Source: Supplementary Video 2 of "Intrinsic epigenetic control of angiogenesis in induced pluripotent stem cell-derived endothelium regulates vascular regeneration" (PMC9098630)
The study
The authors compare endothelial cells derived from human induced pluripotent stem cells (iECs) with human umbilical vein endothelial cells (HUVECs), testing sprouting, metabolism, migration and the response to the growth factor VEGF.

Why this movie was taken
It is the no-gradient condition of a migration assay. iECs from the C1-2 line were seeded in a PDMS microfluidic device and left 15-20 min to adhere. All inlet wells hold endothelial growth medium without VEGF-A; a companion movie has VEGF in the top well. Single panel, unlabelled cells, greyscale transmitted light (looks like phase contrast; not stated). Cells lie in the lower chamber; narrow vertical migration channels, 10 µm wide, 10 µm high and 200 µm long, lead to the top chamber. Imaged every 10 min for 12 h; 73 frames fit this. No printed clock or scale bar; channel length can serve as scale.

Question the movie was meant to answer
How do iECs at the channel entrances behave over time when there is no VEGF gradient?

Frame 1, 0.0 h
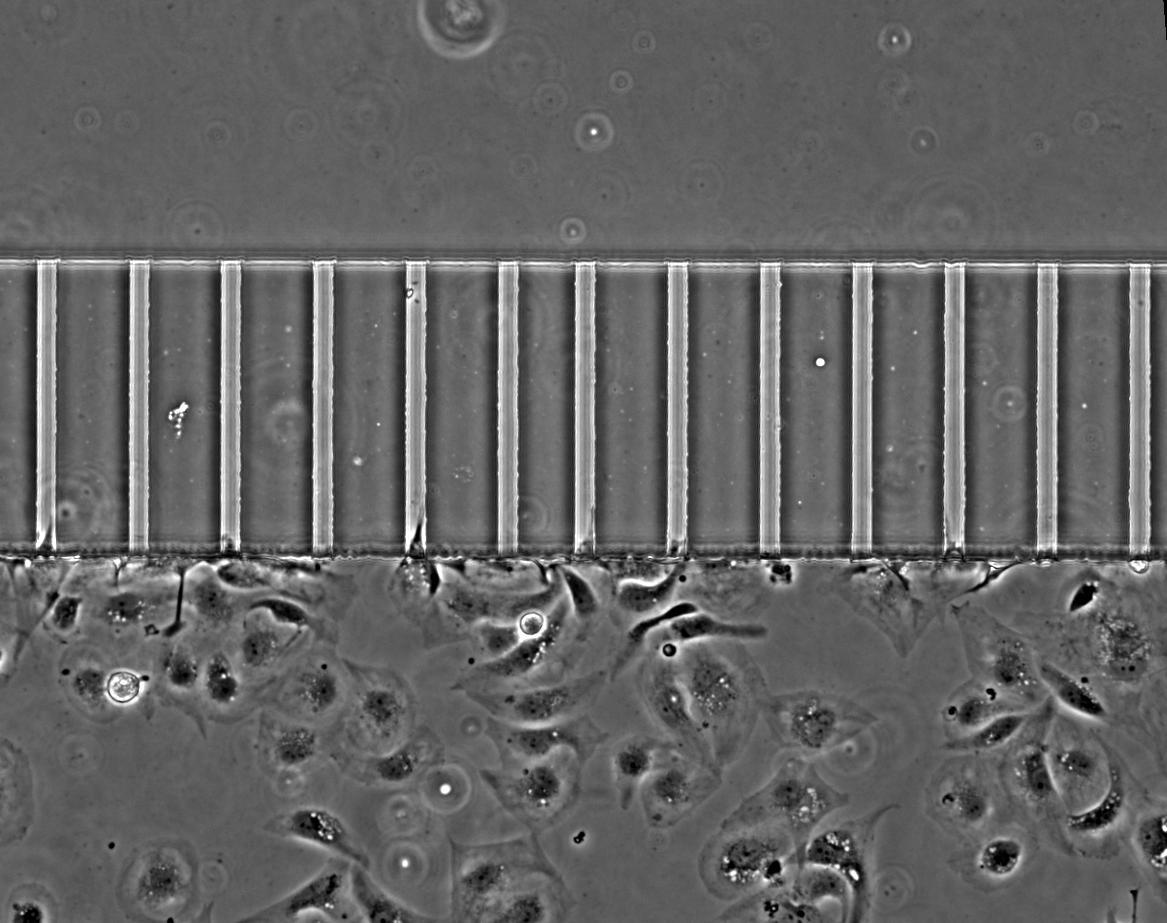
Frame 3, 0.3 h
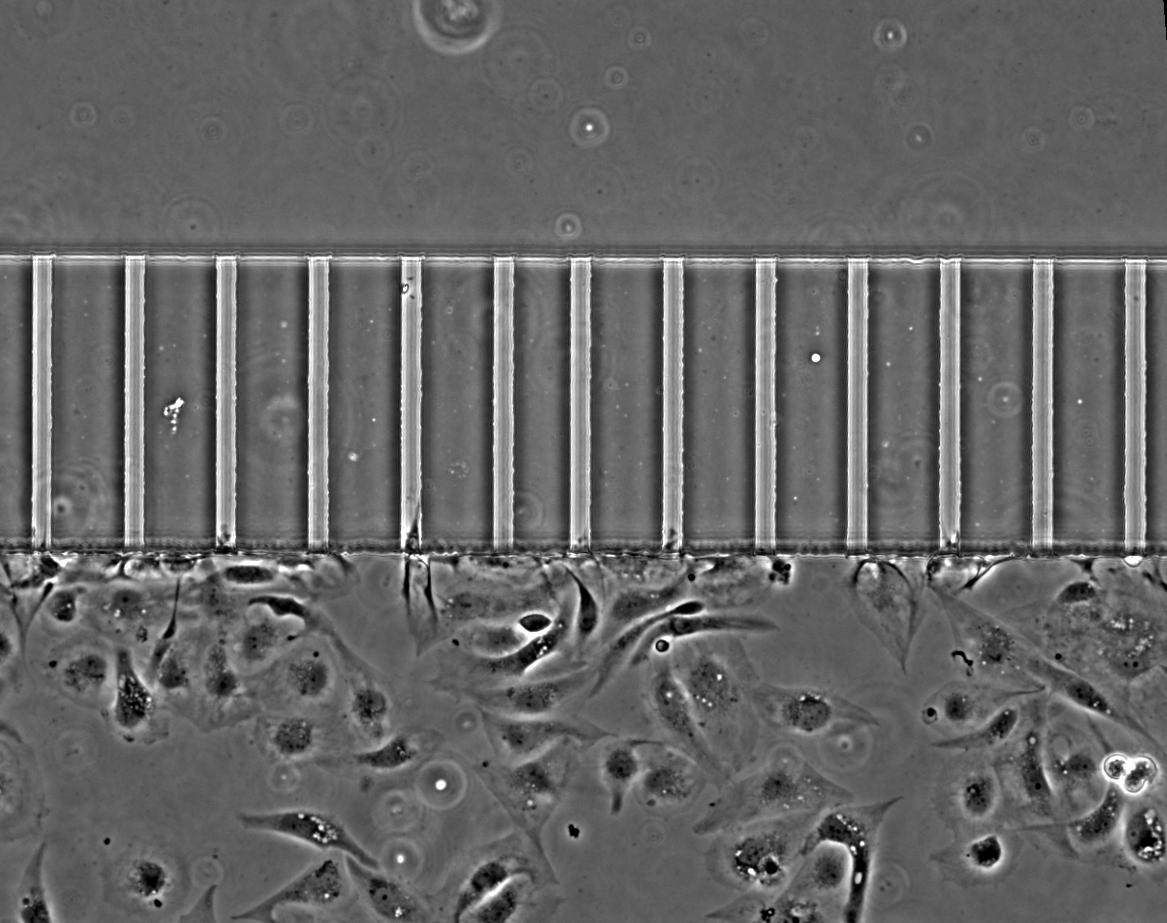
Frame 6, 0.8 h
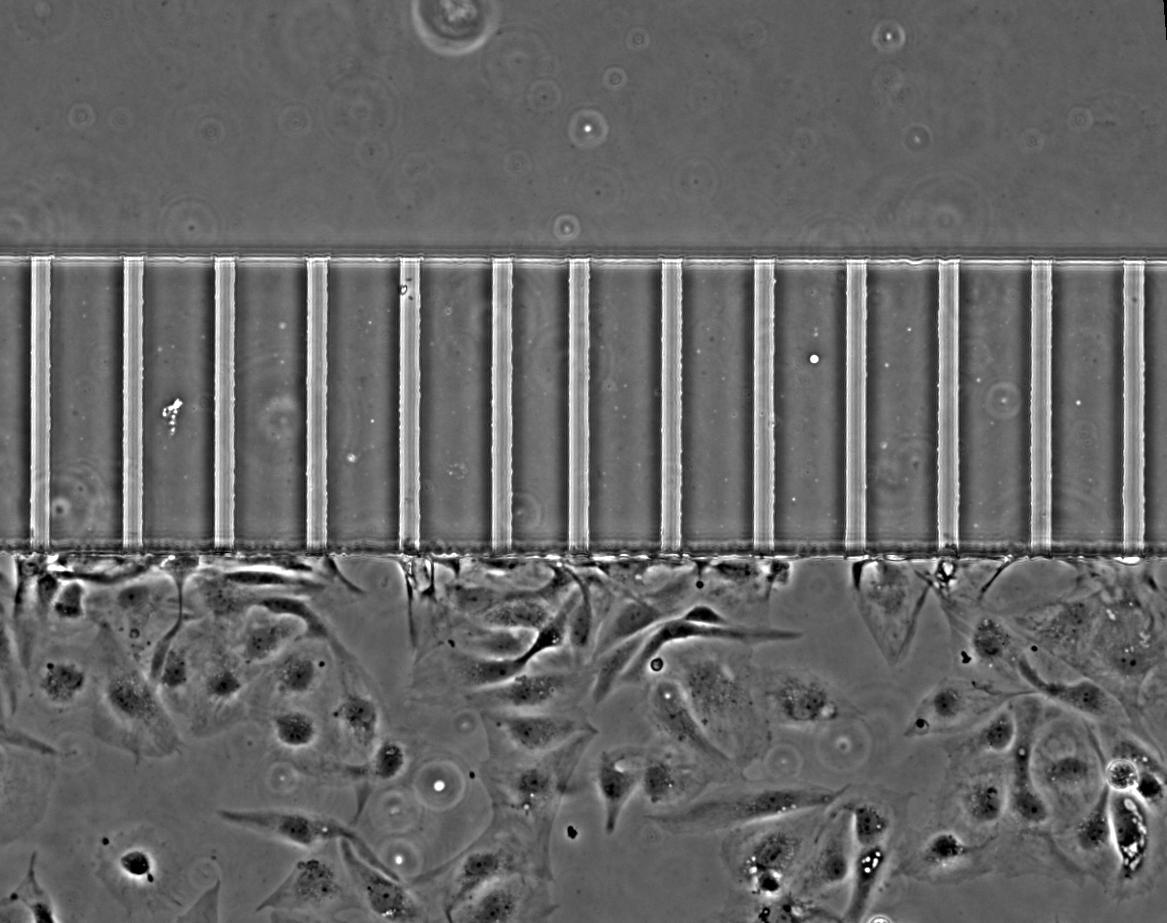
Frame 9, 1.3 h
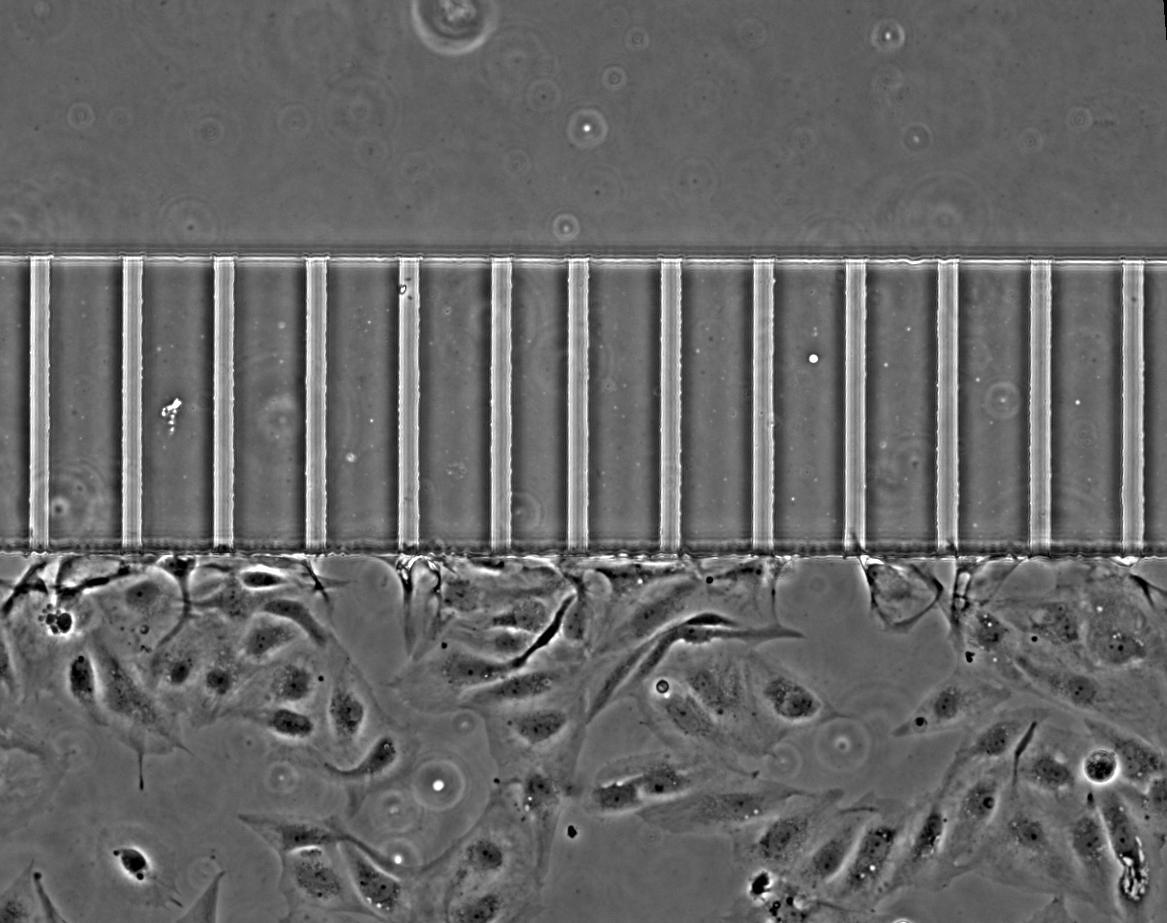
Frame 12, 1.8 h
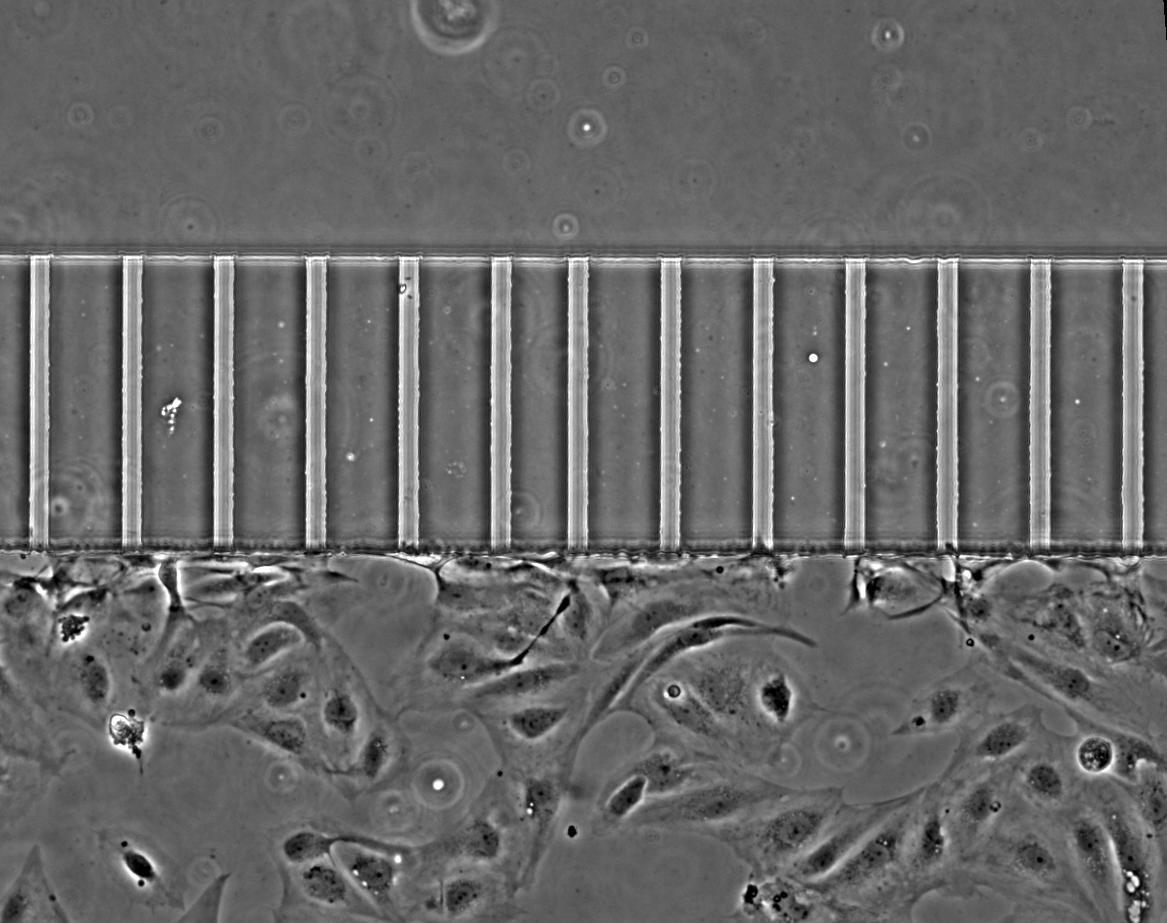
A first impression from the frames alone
Deep channel probing is confined to the first 4 h, then gives way to brief or mouth-only contacts. Frames: thin processes enter the fifth, ninth and eleventh channels up to 3.7 h, the longest roughly 40 µm, and none brings a cell body in. After that, contacts at the fourth (5.7-7.8 h) and third (8.5 h, 9.7 h) channels stop at the mouth, although cells keep moving and spreading. The background does not predict that probing declines with time in a constant, VEGF-free condition. Established: cell-cell adhesion can restrain protrusion, and freshly plated cells are often more exploratory. Inference: joining a sheet, or the end of a post-seeding spreading phase, switches the cells from exploration to lateral cohesion. A VEGF comparison that pools all 12 h could therefore mix two states.

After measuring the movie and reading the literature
Unstimulated vessel-lining cells stop probing channels early
In one device without a growth-factor gradient, stem-cell-derived vessel-lining cells pushed thin arms into 7 of 13 narrow channels, all in the first third of filming, and no cell body followed; the paper already mentions the early timing, and one movie cannot show why it stops.

What could not be tested comes first. There is no second VEGF-free movie, and cell junctions and neighbours cannot be scored here, so the proposed cause, a switch from exploration to sheet cohesion, is untested.

What is seen. In this one VEGF-free device, iEC processes entered 7 of 13 channels, all by frame 22, and no cell body followed. After frame 23, none of 598 focused channel-frames holds a process of 12 µm or more, against 39 of 234 before. This is not blindness: early processes pasted into late frames at half contrast were found 60 of 60 times. At the lowest threshold six faint late calls of 10-18 µm appear, four in channel 1, so shallow late entry is not excluded.

How it should be redescribed. This is not one declining behaviour. Six of 13 channels already contained processes at frame 1, which shrank by about 1 h. Only three (5, 9, 11) showed new deep growth, nearly together at frames 15-22, after a frame with none anywhere. Cells were loaded by pressure-driven flow, so some early processes may be a loading effect; that is inference. Three neighbouring events, p about 0.03 if independent, are a thin basis for a change of state.

Why it stops. Loss of cells from the mouths explains channel 5, which soon faces bare floor, but not channels 9 and 11, which stay occupied for 6.5-8 more hours. Wall cells remain motile but slow somewhat and lie along the wall. In the VEGF movie a crowded sheet starts new processes late in 3 of 13 channels, so joining a sheet is not sufficient to stop probing, although VEGF may override it. A transient post-seeding phase that is not renewed without a gradient is the simplest account, at about even odds.

Clock. By eye, the figure panels labelled 6 h resemble frames 50-54 of the movies, not frame 37. "4 h" is therefore nominal.

What is known. The paper says that iECs "extend cellular processes into the channel at early time points to probe the environment" and did not fully migrate through without a gradient. Fig. 2d shows this field with empty channels and Fig. 2e shows no entry. Supplementary Fig. 2b (HUVEC) could not be displayed. Entry without VEGF is zero throughout, so pooling 12 h does not harm that conclusion. The nearest other paper opened reports VEGF-independent endothelial filopodia in open lattices. What is left as new is only the time course.

Verdict: observation sound in one device, cause unresolved, main point already in the source paper.

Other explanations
1. Sheet cohesion suppresses probing (first reader), about 20%; untested. For: wall cells become more joined and lie along the wall. Against: in the VEGF movie a crowded sheet starts new processes after about 6 h in 3 of 13 channels (2, 10, 12), so joining is not sufficient to stop probing; VEGF could override it.
2. Lost opportunity, about 15% as main cause. For: channel 5 keeps only about 1 occupied hour after frame 23, and final occupancy is about 0.7. Against: channels 9 and 11 keep 6.5-8 occupied hours without deep re-entry; 11/13 mouths are occupied most of the late time.
3. Chance clustering or a local disturbance in one device, about 12%. For: only three new events, nearly synchronous; four focus jumps in frames 11-23. Against: focused frames between the jumps show real processes.
4. Visibility artefact, about 3%. Against: 60/60 pasted processes detected; edge sharpness steady at 7.4-7.9. For: faint late calls exist at the lowest threshold.

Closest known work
Nearest: PMC9098630 (source, opened). Same movie, already states early probing and no full migration without VEGF. Left as new: only the time course (0/598 after frame 23; withdrawal then a three-channel burst).
PMC8910162 (opened): HUVEC monolayers send filopodia into open 3D lattices without VEGF; in closed lattices the cortex stops 1-2 µm below the top. Differs: vertical structures, 1-3 days after seeding, no loss over hours.
PMC3112217 (opened): bovine aortic endothelial cells in tapered channels enter or turn back. Differs: single migrating cells; cells touching others excluded.
PMC4320108, PMC4015342 (abstracts only): lamellipodia persist in confluent endothelium; junctions and contact inhibition.
Nine searches found no timed loss of channel probing in unstimulated endothelial cells; this covers only openly licensed titles and abstracts.

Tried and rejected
A kymograph using only a temporal median gave false 200 µm depths in out-of-focus frames; replaced. VEGF-movie depth values are corrupted by focus frames and cells present at the start, so only kymograph shapes and frames are used. Whole-chamber texture saturates (0.92-0.99) and could not test cohesion. My first count at 20 µm was too strict for the positive control in channels 9 and 11, so 12 µm is now the headline.

